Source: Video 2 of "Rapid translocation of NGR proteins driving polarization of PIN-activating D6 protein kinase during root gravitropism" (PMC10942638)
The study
The authors image living Arabidopsis thaliana roots on a vertically mounted confocal microscope with a rotating stage, turn the roots relative to gravity while imaging, and follow proteins in the columella, the central root cap cells that sense gravity through sedimenting starch-rich plastids (statoliths).

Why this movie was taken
It compares a kinase, D6PK, in two genotypes after a gravity stimulus. D6PK is known to activate PIN auxin exporters. It is tagged with mCherry and expressed from its own promoter (mCH-D6PK); the grey signal is this protein. Top panel: Col-0 (wild type). Bottom panel: ngr1/2/3 triple mutant, which lacks three NGR proteins needed for normal root gravitropism. Root tips point right. The related figure used a 180° rotation; the video caption says only "gravitropic stimulus", and the direction of gravity is not marked in the frames. The printed clock runs from 0 to 9 min, presumably from the stimulus. Scale bar 50 µm. Black strips at the edges contain no image data.

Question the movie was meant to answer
Where is D6PK in root tip cells after the stimulus, does its distribution change with time, and is it the same in both genotypes?

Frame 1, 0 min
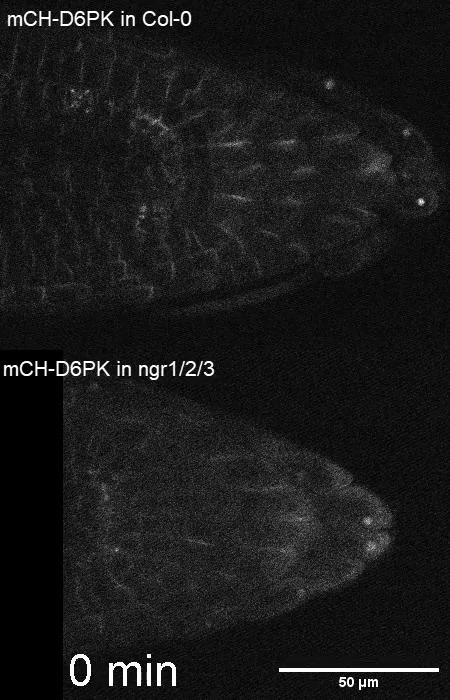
The columella of each root is the gravity sensor: its statoliths settle onto the new lower side of the cell, and in other work the NGR proteins carry that positional cue from statoliths to the adjoining plasma membrane. PIN exporters in these cells, mainly PIN3 and PIN7, then send more auxin toward the lower flank, where it restrains elongation and bends the root. PINs need activation by kinases such as D6PK, so the movie asks whether D6PK redistributes along columella membranes after reorientation and whether that depends on NGRs. Statoliths and PINs are not labelled here.

At 0 min, wild-type columella cells hold mCH-D6PK mostly along their side boundaries, as short streaks parallel to the root axis in several cell files. In the tier nearest the stem cells both flanks are equally strong, but in the next tier the streak away from the detaching root cap layer stands out about twice as strongly as its counterpart on the other flank. This is probably the pattern left from before the turn. Abutting membranes cannot be resolved, so a streak could belong to either neighbour. In the meristem behind, D6PK marks transverse cell ends, consistent with its known polarity at the rootward membrane. Puncta near the stem cell region may be endosomal or newly formed membrane pools.

The mutant also places some D6PK on columella side boundaries, but the streaks are fewer and fainter over a diffuse background, without an obvious one-sided bias. That could reflect weaker membrane association, lower expression or a different focal plane.

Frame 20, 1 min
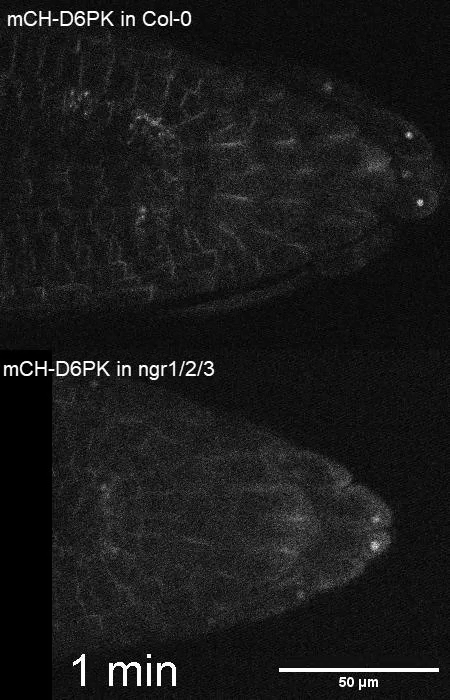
Wild-type columella cells have already begun to lose D6PK from their strongest side boundaries. Over this first minute the streaks in the two tiers nearest the stem cells fall steadily by roughly a quarter to a third, on both flanks, while staying in the same places. Bleaching or a change of focus is an unlikely cause, because D6PK at the meristem's transverse ends, the puncta near the stem cells beside the upper file of streaks and the overall signal of the columella hold their level. The kinase is therefore probably leaving the plasma membrane for the cytosol or endosomes, and D6PK is known to move rapidly on and off the membrane through GNOM-dependent trafficking (PMC10881395).

No flank gains D6PK yet. In shoots, statoliths take about 2 min to settle (PMC8039511), so an early loss could follow the removal of the old cue as statoliths lift from the former lower side, before a new cue is in place. That link is a guess, since neither statoliths nor NGRs are labelled.

The mutant's columella keeps its few faint streaks over diffuse signal with no comparable decline. Its difference from wild type was there at the start, so it is not a response to the stimulus.

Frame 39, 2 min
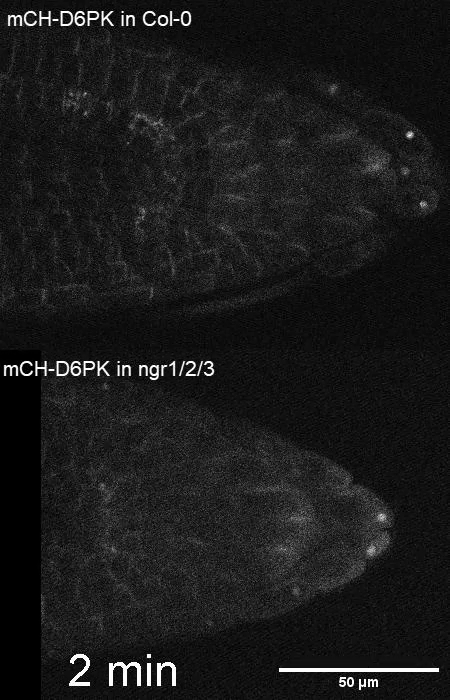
Wild-type columella cells keep releasing D6PK from their side boundaries, without yet adding it anywhere else. By this point the strongest streaks in the two tiers nearest the stem cells have lost about half of their starting contrast, falling continuously on both flanks and in the middle. The boundaries at the outer edge of the columella, beside the detaching cap layer, hold their level. Signal within the same cells does not fall and rises slightly toward that layer, as expected if the kinase passes from the membrane into the cytosol rather than being degraded or bleached.

Meristem cells keep D6PK at their transverse ends, so the loss is particular to gravity-sensing cells and not a general collapse of polarity. A small tilt may contribute, because the puncta near the stem cells dim somewhat on one side, but it does not account for a fall across several files and two tiers.

The mutant's columella keeps its few streaks over diffuse signal, with at most a slight weakening of one of them. A release that in wild type empties strong membrane pools is therefore not seen here, though the mutant has little membrane signal to lose.

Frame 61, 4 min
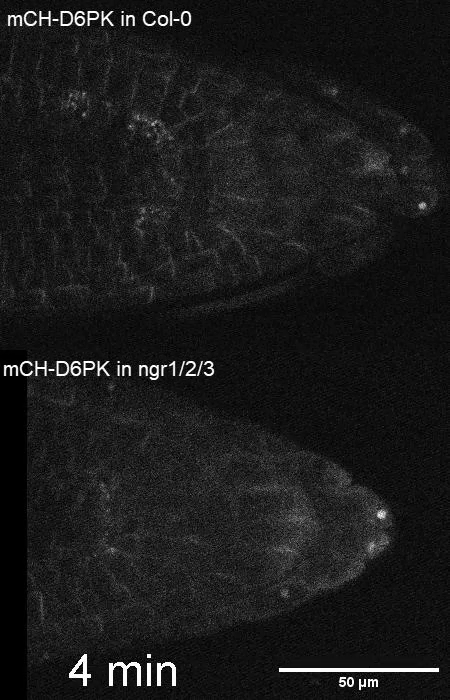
Wild-type columella cells reach their lowest D6PK membrane level at about 4 min, and the loss has become uneven. On the flank away from the detaching root cap layer the two strongest early streaks have lost about three quarters of their contrast, and the central boundaries have almost merged with the diffuse signal. On the flank beside that layer, the streak nearest the stem cells stops fading after 2 min at about half of its starting strength, and the outermost boundaries hold steady, although the second-tier streak there is also nearly gone.

The likeliest process is general release of D6PK from plasma membrane into cytosol or endosomes, with retention on the membranes nearest the detaching layer. This would weaken PIN activation across the columella while leaving relatively more on that flank. Meristem membranes, lateral cap membranes and the diffuse patch at the columella tip keep their level, so focus explains little of it, even though bodies in shed-type outer cap cells come and go.

The mutant's few columella streaks fluctuate without a comparable loss or flank difference. Their weakness would hide a small shift, but not one as large as in wild type.

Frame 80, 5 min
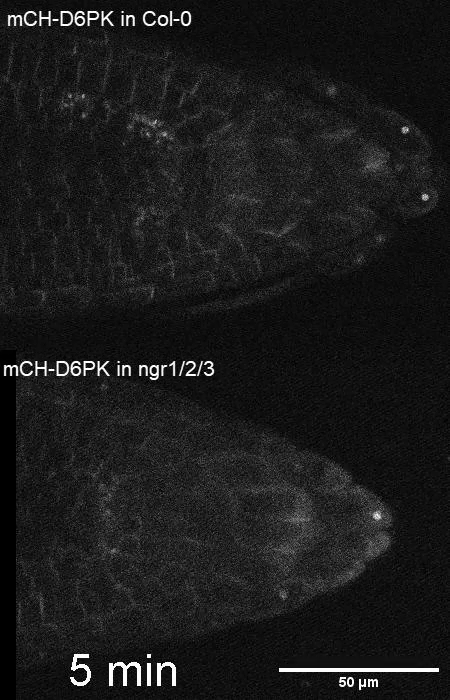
Wild-type columella cells now place D6PK on a membrane that carried almost none before. From about 4 min a new oblique streak grows on the outer boundary of the second tier, beside the detaching cap layer. It joins an older short streak there to make a bent line, and by 5 min it is about three times as strong as at 4 min. The inner side boundary next to it in the same tier also starts to regain D6PK. Neither the central boundaries nor the files on the opposite flank recover, so recruitment is confined to one flank.

The order matters: loss from the earlier membranes comes first and gain at new ones follows, as expected if D6PK passes through a cytosolic or endosomal pool before being recruited to a newly marked membrane. In other roots of this study, filmed in the same kind of display, tips bend toward the side that corresponds here to the detaching layer, so this is probably the new lower flank. A focus change is unlikely to add one boundary while meristem and cap membranes stay level.

The mutant's columella keeps weak lateral streaks over diffuse signal and gains no such boundary. Its puncta near the stem cells persist.

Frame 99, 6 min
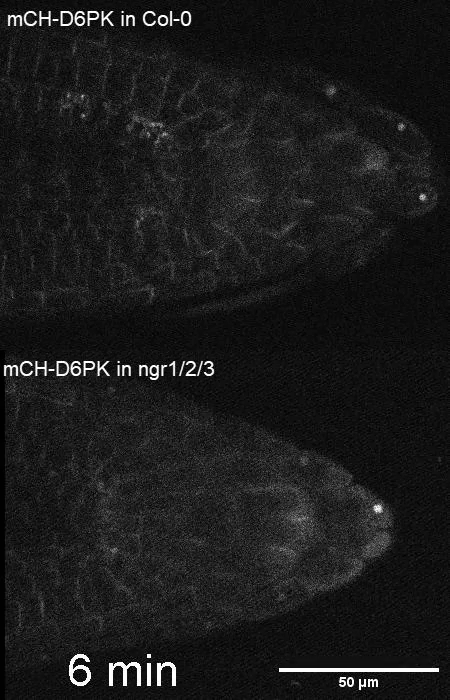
Wild-type columella cells extend the recruitment of D6PK on the flank beside the detaching cap layer. The inner side boundary of the second tier there strengthens by about half again and now exceeds its level at 0 min. In the tier nearest the stem cells the streak on that flank changes place within its cell: its stem-cell end fades while a shorter, sharper streak forms about 5 µm further toward the tip. The bent outer streak holds its new strength. On the opposite flank the boundaries stay as weak as at 4 min, so the bias toward one flank is now clear.

Delivery of D6PK to restricted membrane patches fits this better than retention alone, because the streaks grow and appear in new positions. Such patches could be where statoliths have come to rest and NGRs have reached the membrane, but neither is labelled. The focus of the stem cell puncta and outer cap bodies still varies a little, without following the time course of the streaks.

The mutant columella keeps its few streaks and shows no gain toward either flank. Its central distal streak becomes a little stronger, on the root axis, which would not favour one side.

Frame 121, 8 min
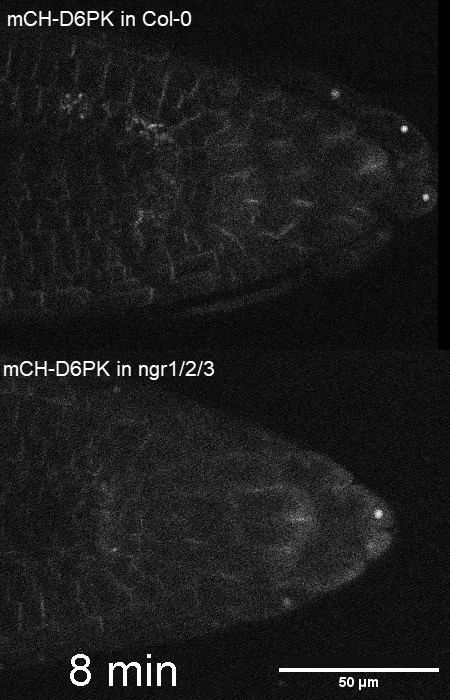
Wild-type columella cells recruit D6PK to a further boundary on the flank beside the detaching cap layer. From about 7 min a short oblique streak appears at the tipward end of the cell nearest the stem cells in that flank, where there was no signal above the diffuse level before. It forms about 3 min after the similar streak in the next tier, so the tiers respond at different times. The inner side boundaries on this flank hold or strengthen, and the bent outer streak is stable.

The central boundary nearest the stem cells partly regains D6PK, whereas the two strong early streaks on the opposite flank remain at about a third of their starting strength or a little more. The kinase has therefore not emptied completely from that side, but its balance has reversed. If D6PK activates PINs here as it does elsewhere, more auxin export would be enabled toward the favoured flank.

The mutant's central distal streak brightens further over diffuse D6PK, and a weak transverse boundary behind it becomes visible. Neither lies on one flank. This is compatible with NGRs being needed to polarise D6PK, but the mutant's weak starting signal leaves that inference provisional.

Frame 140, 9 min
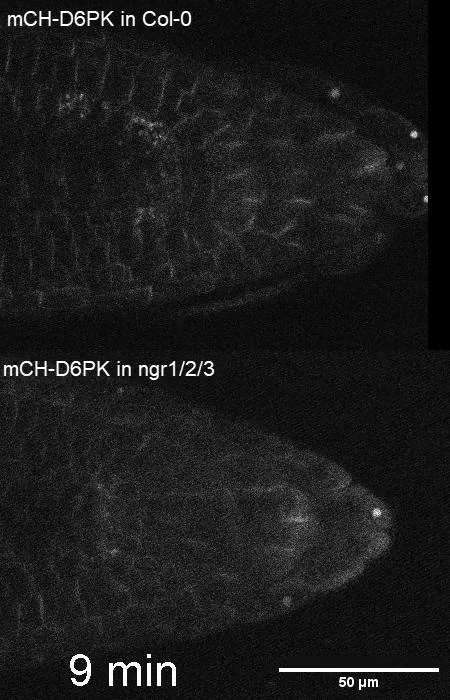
Wild-type columella cells keep adding D6PK on the flank beside the detaching cap layer. The newest oblique streak near the stem cells gains about half again in strength, and the second tier's inner boundary also strengthens. On the opposite flank only the boundary nearest the stem cells recovers somewhat, to less than half of its starting strength, and its second-tier neighbour does not. The central boundary nearest the stem cells is back to about its starting level. The difference between the flanks therefore persists, and in the second tier it widens, while D6PK as a whole returns to the columella membranes.

Renewed delivery that is strongest on one flank would produce this. Partial return elsewhere suggests that the new polarity is a graded preference and not an exclusive one. Root and tip drift slightly, but meristem and cap membranes change little, so a shifting optical section can account for small fluctuations and not for the pattern.

The mutant's columella keeps its bright central distal streak and a weak lateral contour over diffuse signal, with no flank bias. The two genotypes thus differ in their starting membrane signal and also in their response, at least in these two roots.

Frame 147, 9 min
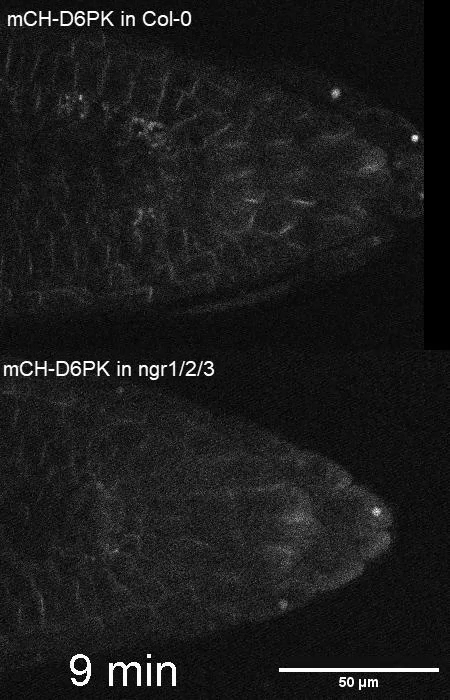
Wild-type columella cells end the movie with D6PK biased toward the flank beside the detaching cap layer. In this last half minute the inner boundaries there reach their highest level since the stimulus in the tier nearest the stem cells and the highest of the whole movie in the next, and the two oblique outer streaks remain strong. The corresponding boundaries on the opposite flank are about half as strong. At 0 min the second tier had the opposite balance, so D6PK polarity in that tier has reversed within ten minutes. Stem cell puncta and meristem polarity persist, so the change belongs to the columella.

In the mutant, the central distal streak looks more diffuse only in the final image. Variation of that size occurs between single images elsewhere in the movie, so it need not mean that D6PK left the membrane. No boundary on either flank has gained D6PK over the movie.

Over nine minutes, wild-type D6PK first leaves columella membranes and then returns mainly on one flank, while the mutant shows neither step clearly. This fits NGR-dependent repolarisation of the kinase, although one faint mutant root cannot prove it.

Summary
Columella cells sense gravity as statoliths settle on their new lower side. In other work, NGR (LAZY) proteins pass this cue to the adjoining membrane, and PIN polarisation or activation is thought to follow, partly through D6PK (PMC12646229). PINs can then send auxin toward the lower flank and bend the root.

At 0 min, wild-type columella cells hold D6PK as sharp streaks on side boundaries, and the second tier favours the flank away from the detaching cap layer. D6PK then leaves these membranes steadily from the first minute. By 4 min the strongest early streaks on that flank have lost about three quarters of their contrast, while signal inside the cells does not fall. From 4 to 5 min D6PK appears on a new outer boundary on the flank beside the detaching layer. Inner boundaries there strengthen from 5 to 9 min, and a second new boundary forms from about 7 min. The opposite flank recovers only in part and ends about half as strong.

Mutant columella cells keep a few weak streaks over diffuse D6PK and show no comparable loss or one-sided gain. Meristem cells retain D6PK at transverse ends throughout.

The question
D6PK lies at transverse ends of meristem cells, on columella side boundaries and in puncta near the stem cells. In wild type its columella distribution changes with time: release within 4 min, then recruitment mainly to one flank by 5–9 min. Stable meristem, cap and overall signals make bleaching or focus a minor contribution.

Gravity is not marked. In the study's other movies, roots bend toward the side corresponding here to the detaching layer. In one of them, YFP-D6PK in another root also fades by about 4 min after a 180° turn and returns on that side by 8 min, and it does so again after a second turn. The favoured flank is therefore probably the new lower one.

The genotypes differ: the mutant starts with fewer, weaker streaks and gains none on either flank. This supports NGR-dependent repolarisation, but one faint root cannot establish it.

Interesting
1. Mutant meristem cells still carry D6PK at transverse boundaries, seen most clearly at 5–9 min, although columella streaks are sparse. NGRs may therefore matter for D6PK mainly in the columella. Confidence is moderate, because focal planes differ. Membrane-to-cytosol ratios from z-stacks of both tissues, with an NGR rescue, would test this.

2. Clustered puncta near the wild-type stem cells persist for nine minutes, while columella streaks are lost and rebuilt. They could be endosomal pools, forming cell plates or mCherry accumulating in vacuoles. Persistence is clear, but identity is a guess. Co-imaging with FM4-64, endosomal and cell-plate markers, plus brefeldin A treatment, would separate these.

3. Wild-type columella cells lose D6PK before they regain it, and the two tiers gain their new outer boundary about 3 min apart. D6PK may pass through a cytosolic or endosomal pool that is drawn to whichever membrane the statoliths reach, with settling time setting the delay. The order is clear, but the cause is a guess. Photoconverted D6PK, imaged together with statoliths and an NGR marker, would show whether the same molecules move and what precedes recruitment.

